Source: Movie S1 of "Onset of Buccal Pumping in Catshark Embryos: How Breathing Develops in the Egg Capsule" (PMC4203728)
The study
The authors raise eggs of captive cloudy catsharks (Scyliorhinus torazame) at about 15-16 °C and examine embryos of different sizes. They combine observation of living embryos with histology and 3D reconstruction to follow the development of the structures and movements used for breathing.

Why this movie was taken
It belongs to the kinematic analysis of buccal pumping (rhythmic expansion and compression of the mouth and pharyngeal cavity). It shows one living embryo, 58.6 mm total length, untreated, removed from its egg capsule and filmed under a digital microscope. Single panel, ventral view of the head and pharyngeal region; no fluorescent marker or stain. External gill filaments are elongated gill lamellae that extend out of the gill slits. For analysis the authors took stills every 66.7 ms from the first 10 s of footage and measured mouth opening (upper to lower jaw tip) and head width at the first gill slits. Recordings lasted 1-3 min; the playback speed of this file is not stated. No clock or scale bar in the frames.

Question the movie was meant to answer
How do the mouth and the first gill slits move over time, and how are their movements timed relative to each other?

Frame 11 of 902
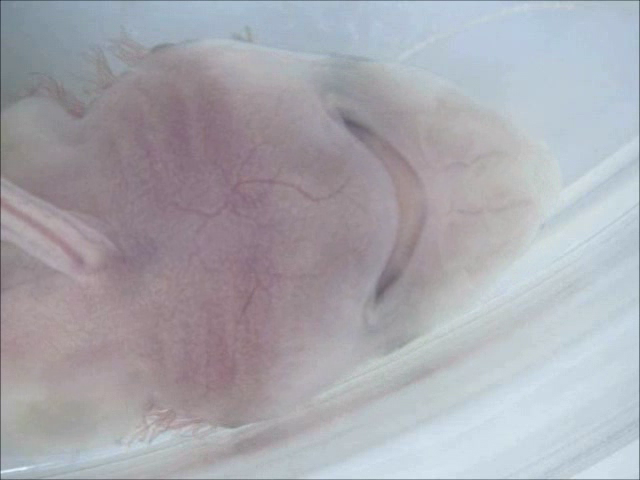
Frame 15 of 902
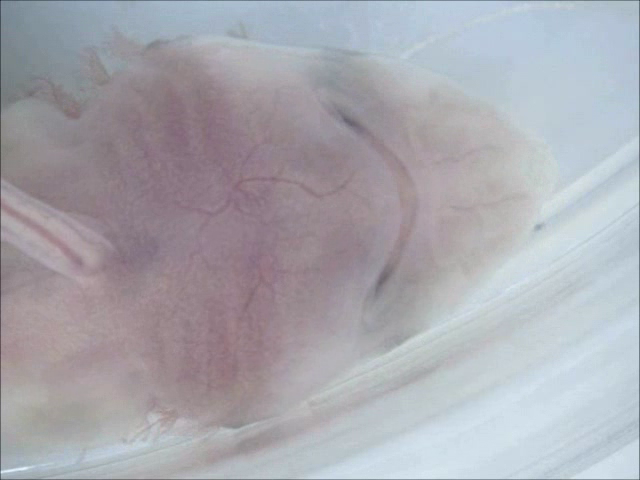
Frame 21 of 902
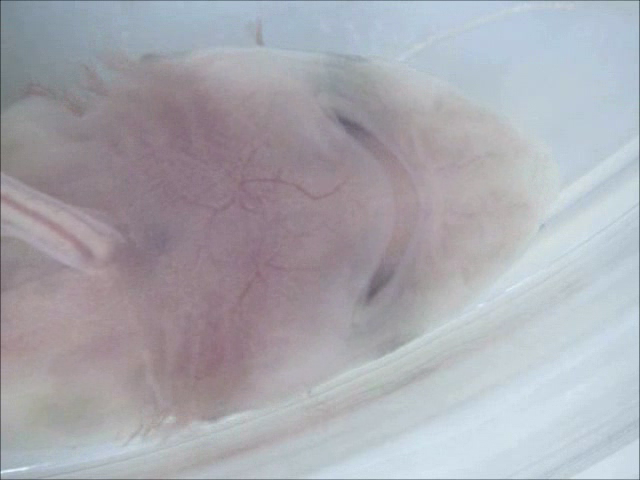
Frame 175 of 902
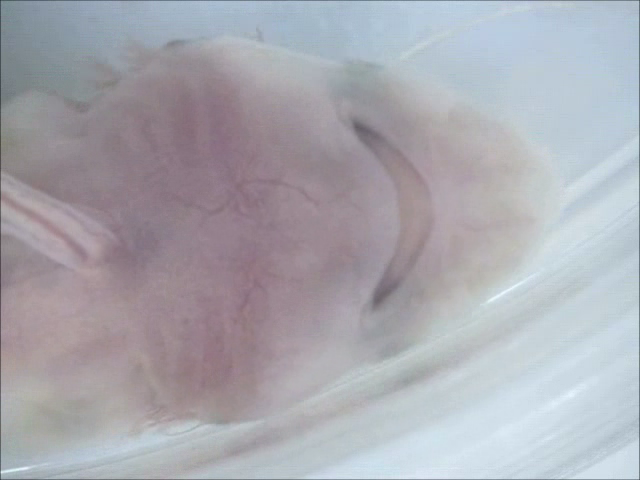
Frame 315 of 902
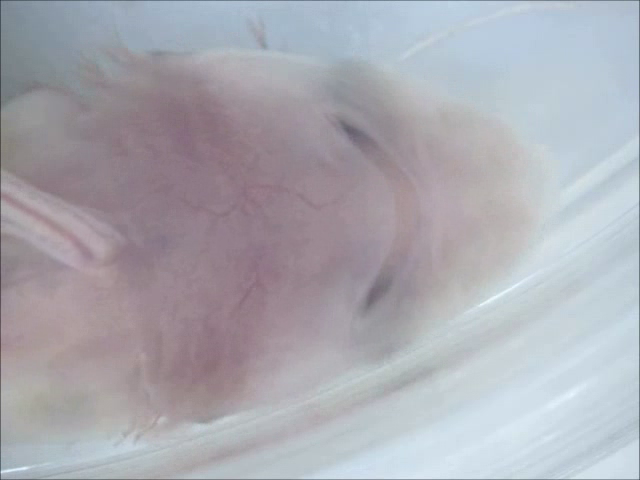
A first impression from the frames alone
External filaments trail during closure and nearly disappear during reopening, suggesting some water may re-enter the gill slits. Seen: rear filaments form a loose trailing brush during closure (frames 15, 412, 438, 746) and are short or hard to see during reopening (315, 335, 465, 875). Established: in grown sharks the gill flaps close during inspiration and limit backflow. Inference: in the embryo, filaments lying through the slits may hold the flaps ajar, so flow is partly tidal. That would also ventilate the external filaments themselves, giving the pump a function before internal gills take over. Head tilt could also hide the filaments.

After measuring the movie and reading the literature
Shark embryo gill fringes pulse with each breath
In one filmed catshark embryo the gill fringes outside the body showed more during late mouth closure than during early reopening in 40 of 40 measured breaths on one side and 22 of 22 on the other, but the direction of water flow at the gill slits was not tested.

What cannot be settled comes first: no dye, fine particles or side view exist, so the direction of water at the slits is untested, and Movie S2 cannot serve as a repeat. What can be settled is the cycle itself, in one embryo.

Late catshark embryos carry loose gill filaments outside the slits while already pumping water through mouth and pharynx. The first reader saw them spread during closure and almost vanish in reopening, and proposed that water partly re-enters the slits.

The cycle is real. I found 42 flank-narrowing events about 20 frames apart. Filament signal was higher in late mouth closure than in early reopening in 40 of 40 cycles on the lower flank, and in 22 of 22 and 21 of 22 for two upper tufts, using a measure that follows the body and tolerates blur; blank water showed no difference. 'Nearly disappear' is too strong: filaments persist in cited frames 315 and 335 and as thin strands below.

The backflow reading is not established and is somewhat disfavoured. Suction should pull filaments in as the flank re-expands, yet signal rises then in 22 of 22, 19 of 22 and 38 of 40 cycles. A white clump passing the rear slits moved tailward in 62 of 62 samples with no pull toward the body, weak evidence because it appears to lie ventral to the body. Passive folding, with foreshortening as head and trunk shift each cycle, is my preferred account; in Movie S2 filaments trail with head motion. It has a difficulty: visibility already falls during flank collapse in most cycles, when outflow should stretch the filaments. Blur may be responsible, but I could not prove it.

A forked filament ahead of the first slit, at the spiracle position of Fig. 2 (identity inferred), stands about 24 pixels tall in collapse and 11 in expansion, in 22 of 22 cycles. That is a different phase from the gill tufts on the same flank, so tilt of the whole flank cannot be the only cause. Flow in and out of the spiracle or local wall movement could do it; neither is tested.

The source paper plots only gape and head width, concludes that water leaves by the slits during or just after compression, and none of its six figures shows filament motion within a breath. My searches found no description either. This is a modest, ordinary addition: the filaments move with each breath.

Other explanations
1. Backflow (partly tidal flow) through slits held ajar: about 0.12. Direct test not possible. For: filaments are lowest at or just after the narrowest flank, and the lower flank recovers slowly (2.63 to 3.07 over phase 0-0.27, peak 4.30 at 0.55). Against: both flanks gain, not lose, filament signal during re-expansion; no filament is seen passing inward, though slits are not resolved. A white clump beside the rear slits moved tailward in 62 of 62 samples, with no pull toward the body in re-expansion; weak, because it is one clump that seems to lie ventral to the body.
2. Defocus or motion blur only: about 0.08. For: fast phases are blurred and the vessel index varies 26%. Against: an unthresholded, body-following sum still changes in 40 of 40 and 22 of 22 cycles while blank water does not. Heavy blur could still lose thin strands.
3. Whole-body roll or tilt as the sole cause: about 0.05; a contributor in any case. Both flanks fall together, against roll; the forked filament is tall when gill tufts are low, against a tilt of the whole flank. Pitch was not measured.

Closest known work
PMC4203728 (source, opened) is nearest: same embryo and pump, outflow through the slits, oxygen probably taken by both filaments and internal gills at this stage. Left as new: the per-breath rise and fall of filament visibility, and the different phase of the filament ahead of the first slit. PMC11291541 (opened by keyword): same species, external gills regress, shift to internal gills; no motion. PMC4732404 (opened by keyword): skate embryos flush the case by tail beating; no filament cycle. PMC8210470 and PMC3541397 (abstracts only): embryos stop gill movements when threatened; not filaments. The classic dogfish valve papers are not openly available to me; the adult flap-valve statement was not checked.

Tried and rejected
Red-minus-blue colour index: colour too compressed. Fixed-box dark-strand index alone: sensitive to blur and drift, so repeated with a body-following, unthresholded sum on both flanks. Phase-averaged pictures: too smeared to measure length. Rear-most upper tuft index (up3): contaminated by the moving pale bulge; not relied on. White clump as flow tracer, frames 557-901: no reversal beside the slits, but wrong plane for a decisive test. My earlier view that the two flanks disagree during re-expansion did not hold with the better measure: the lower flank also gains in 38 of 40 cycles.

